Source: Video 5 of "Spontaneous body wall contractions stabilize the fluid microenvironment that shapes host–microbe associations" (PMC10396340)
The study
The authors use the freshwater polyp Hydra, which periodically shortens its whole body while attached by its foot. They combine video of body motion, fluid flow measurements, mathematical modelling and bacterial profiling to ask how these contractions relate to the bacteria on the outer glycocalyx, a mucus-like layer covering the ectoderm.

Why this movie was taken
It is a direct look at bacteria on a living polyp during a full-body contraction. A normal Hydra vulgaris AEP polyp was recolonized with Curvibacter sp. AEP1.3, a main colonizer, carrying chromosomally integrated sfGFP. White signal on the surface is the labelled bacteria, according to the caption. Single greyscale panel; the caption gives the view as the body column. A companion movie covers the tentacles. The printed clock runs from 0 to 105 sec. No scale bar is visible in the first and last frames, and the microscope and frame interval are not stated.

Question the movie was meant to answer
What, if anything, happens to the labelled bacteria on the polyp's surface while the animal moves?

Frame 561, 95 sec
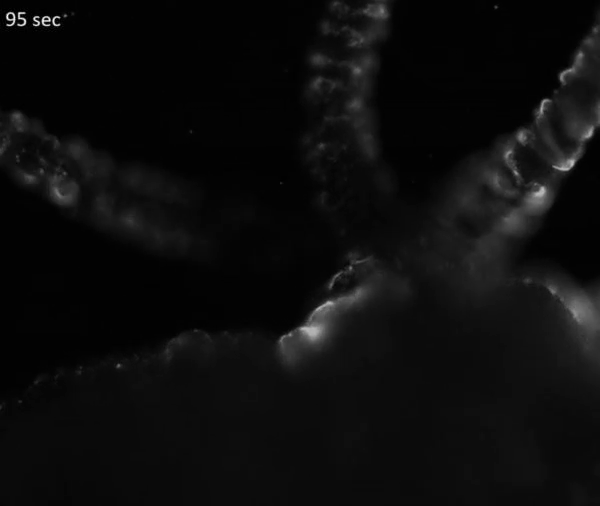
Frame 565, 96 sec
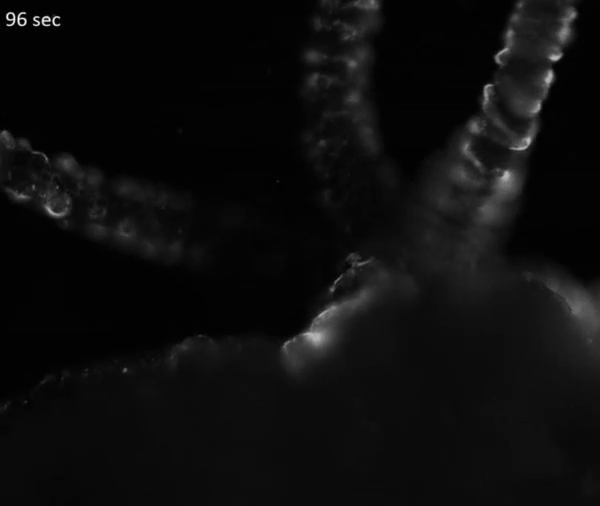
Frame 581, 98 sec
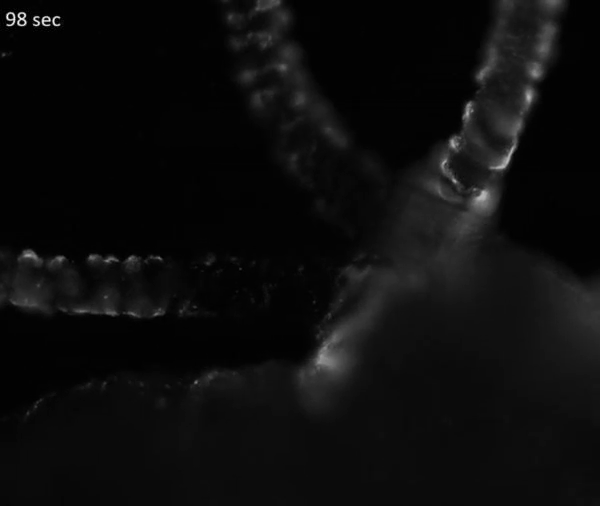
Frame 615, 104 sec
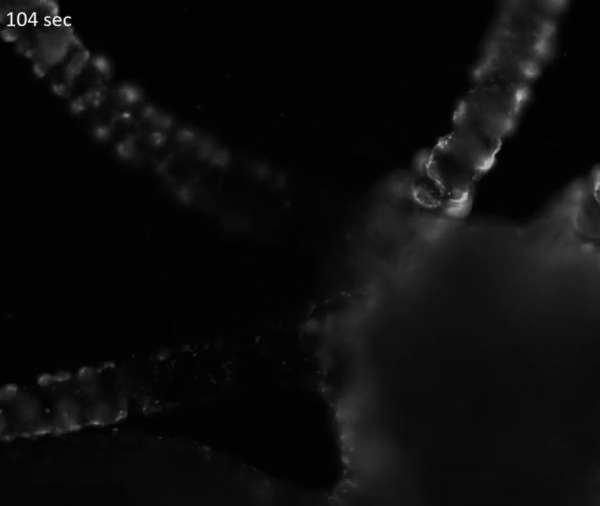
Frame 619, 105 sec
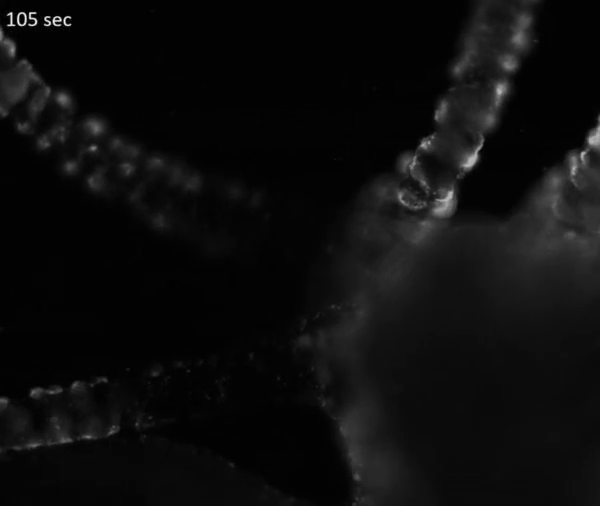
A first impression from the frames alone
Sharp change in colonization pattern along a tentacle. Seen: once this tentacle is in focus, its outer part has bright scalloped rims while its basal part is dark with scattered fine specks, and the change happens over a short distance. The outer tentacle likewise has conspicuous rims beginning at a definite ring. Known: battery cells make up the tentacle ectoderm, and an antibacterial neuropeptide is produced near the hypostome and tentacle bases. Inference: the border may mark a change in cell type, glycocalyx or peptide exposure rather than gradual thinning.

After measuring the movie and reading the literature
Bacteria thin out at some Hydra tentacle bases
On one clearly filmed living Hydra tentacle, the glowing bacterial coat gives way within about two to four surface bumps to a sparsely speckled base; similar dim bases appear on other tentacles, but less sharply, and one contracted tentacle stays bright almost to the head.

What this cannot test comes first: there is no unlabelled polyp, no cell or peptide marker, no peptide depletion and no image stack. The cause of the pattern is therefore open.

The pattern itself is real in one tentacle. Curvibacter, Hydra's main bacterial partner, coats its outer part and leaves a base with scattered specks. The tentacle is blurred at frame 565 and clear from about 581. Mean signal falls about threefold and brightest-rim signal about five- to elevenfold. By the mean, the change takes 58-70 pixels, or roughly two to four scallops; by the rims it is broader. It is a short transition with a sparse tail, not a sharp line.

Focus is not the cause there: base specks are resolved, and open water gives none. The border stays with the tissue as the tentacle moves about 120 pixels, and tentacle width is similar on both sides. The other two main-movie tentacles also dim at the base, but their bases are out of focus.

Video 4 gives a mixed answer. Three of four views have dim bases, with mostly gradual borders. In the fourth, a contracted tentacle, the bright rim runs almost to the head. In one view a sharp edge runs from bright tentacle through a dim base to a bright head flank, so there the base is a gap rather than the end of a gradient. Views were not tracked, so they may share tentacles or even the polyp of the main movie.

The leading explanation is inferred. Augustin and colleagues found strong NDA-1 peptide expression in tentacle bases, sixfold less Curvibacter in head than tentacles, and more in the head after knockdown (PMC5614986). A change of epithelial cell type fits as well, but the scallops are visible only through bacterial signal. Stretch and patchy recolonisation remain possible; a contracted tentacle also has a dim tip.

The source paper shows related views in Figure 4-figure supplement 4, where one contracted tentacle has a dark base and its neighbour does not, but the legend and the passages read do not remark on it. In Fig. 1A bases are not visibly dark.

I judge this a finer-grained case of a known tentacle-versus-head contrast. What is new is modest: the width and position of the transition in one tentacle, and one two-sided gap. Many tentacle bases imaged in depth, with battery-cell and NDA-1 markers and NDA-1 depletion, would decide it.

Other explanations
1. Cell-type or surface-coat change. For: scallops and bacterial coat end together; the base in Video 4 is smooth with lengthwise streaks. Against: scallops are visible only through the bacterial signal, so cell type is not independently seen. About 45% as contributor, compatible with the peptide.
2. Focus. For: 2 of 3 main-movie bases and several Video 4 views are defocused. Against: specks are resolved in the measured base, and both ends of the edge look sharp in Video 4 frame 480. About 10% for the measured tentacle, higher for the others.
3. Stretch dilution or folding. For: in the lower contracted tentacle the bright rim reaches almost to the head, so a dim collar may show only when extended. Against: two contracted views do have dim bases, and width is unchanged across the measured border, though width does not measure lengthwise strain. About 20%.
4. Patchy recolonisation. For: dim tips (30-75 versus about 175 in a contracted tentacle) and unequal bases between views. Against: dim base in 3 of 3 main-movie tentacles and 3 of 4 Video 4 views. About 25%.
5. Nematocyte autofluorescence. Against: bright rims also on head and body, and published Curvibacter lies along epithelial cell shapes. No control; about 10%.

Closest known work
Nearest: PMC5614986 (opened; text only, its figures not seen). Same: Curvibacter higher in tentacles, sixfold lower in head, strong NDA-1 at tentacle bases and around the hypostome, head abundance up on knockdown. Different: bulk DNA from dissected sections. What is left as new is only the position and width of the transition within one live tentacle, and one view of a bright head flank beyond the dim base.
PMC5861309 (opened): labelled Curvibacter densest in the tentacle region and along epithelial cell shapes; no base gap in passages read.
PMC10945409 (opened): regional antimicrobial peptides; Hym121 is confined to tentacles yet inhibits Curvibacter, which complicates a simple peptide story.
PMC3531485 (opened): cuticle covers the whole polyp; no base difference in passages read.

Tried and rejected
My earlier statement that the dim base recurs in every usable tentacle is withdrawn: the lower contracted tentacle in Video 4 is bright almost to the head. My earlier statement that no source figure shows the border is also withdrawn. The width claim had not been measured; it now has been and holds only where the outline is detectable. Results against a sharp universal border: Video 4 profiles decline gradually; rim-based width in the main tentacle is 81-148 px; the 30-px step is under twofold; Fig. 1A shows no obvious dark bases. Mean-signal fits at frames 581 and 585 failed. Contracted Video 4 tentacles are capped near 178, so their ratios are lower bounds. Fixed-box head-flank readings at 460 and 500 gave only 11 and 6 because the boxes missed the flank; row-by-row maxima replaced them. Main-movie head-patch brightness fell from 185 to 109 as it defocused and drifted, so no ratio is claimed there. Videos 1-3 not opened, as they are described without labelled bacteria.

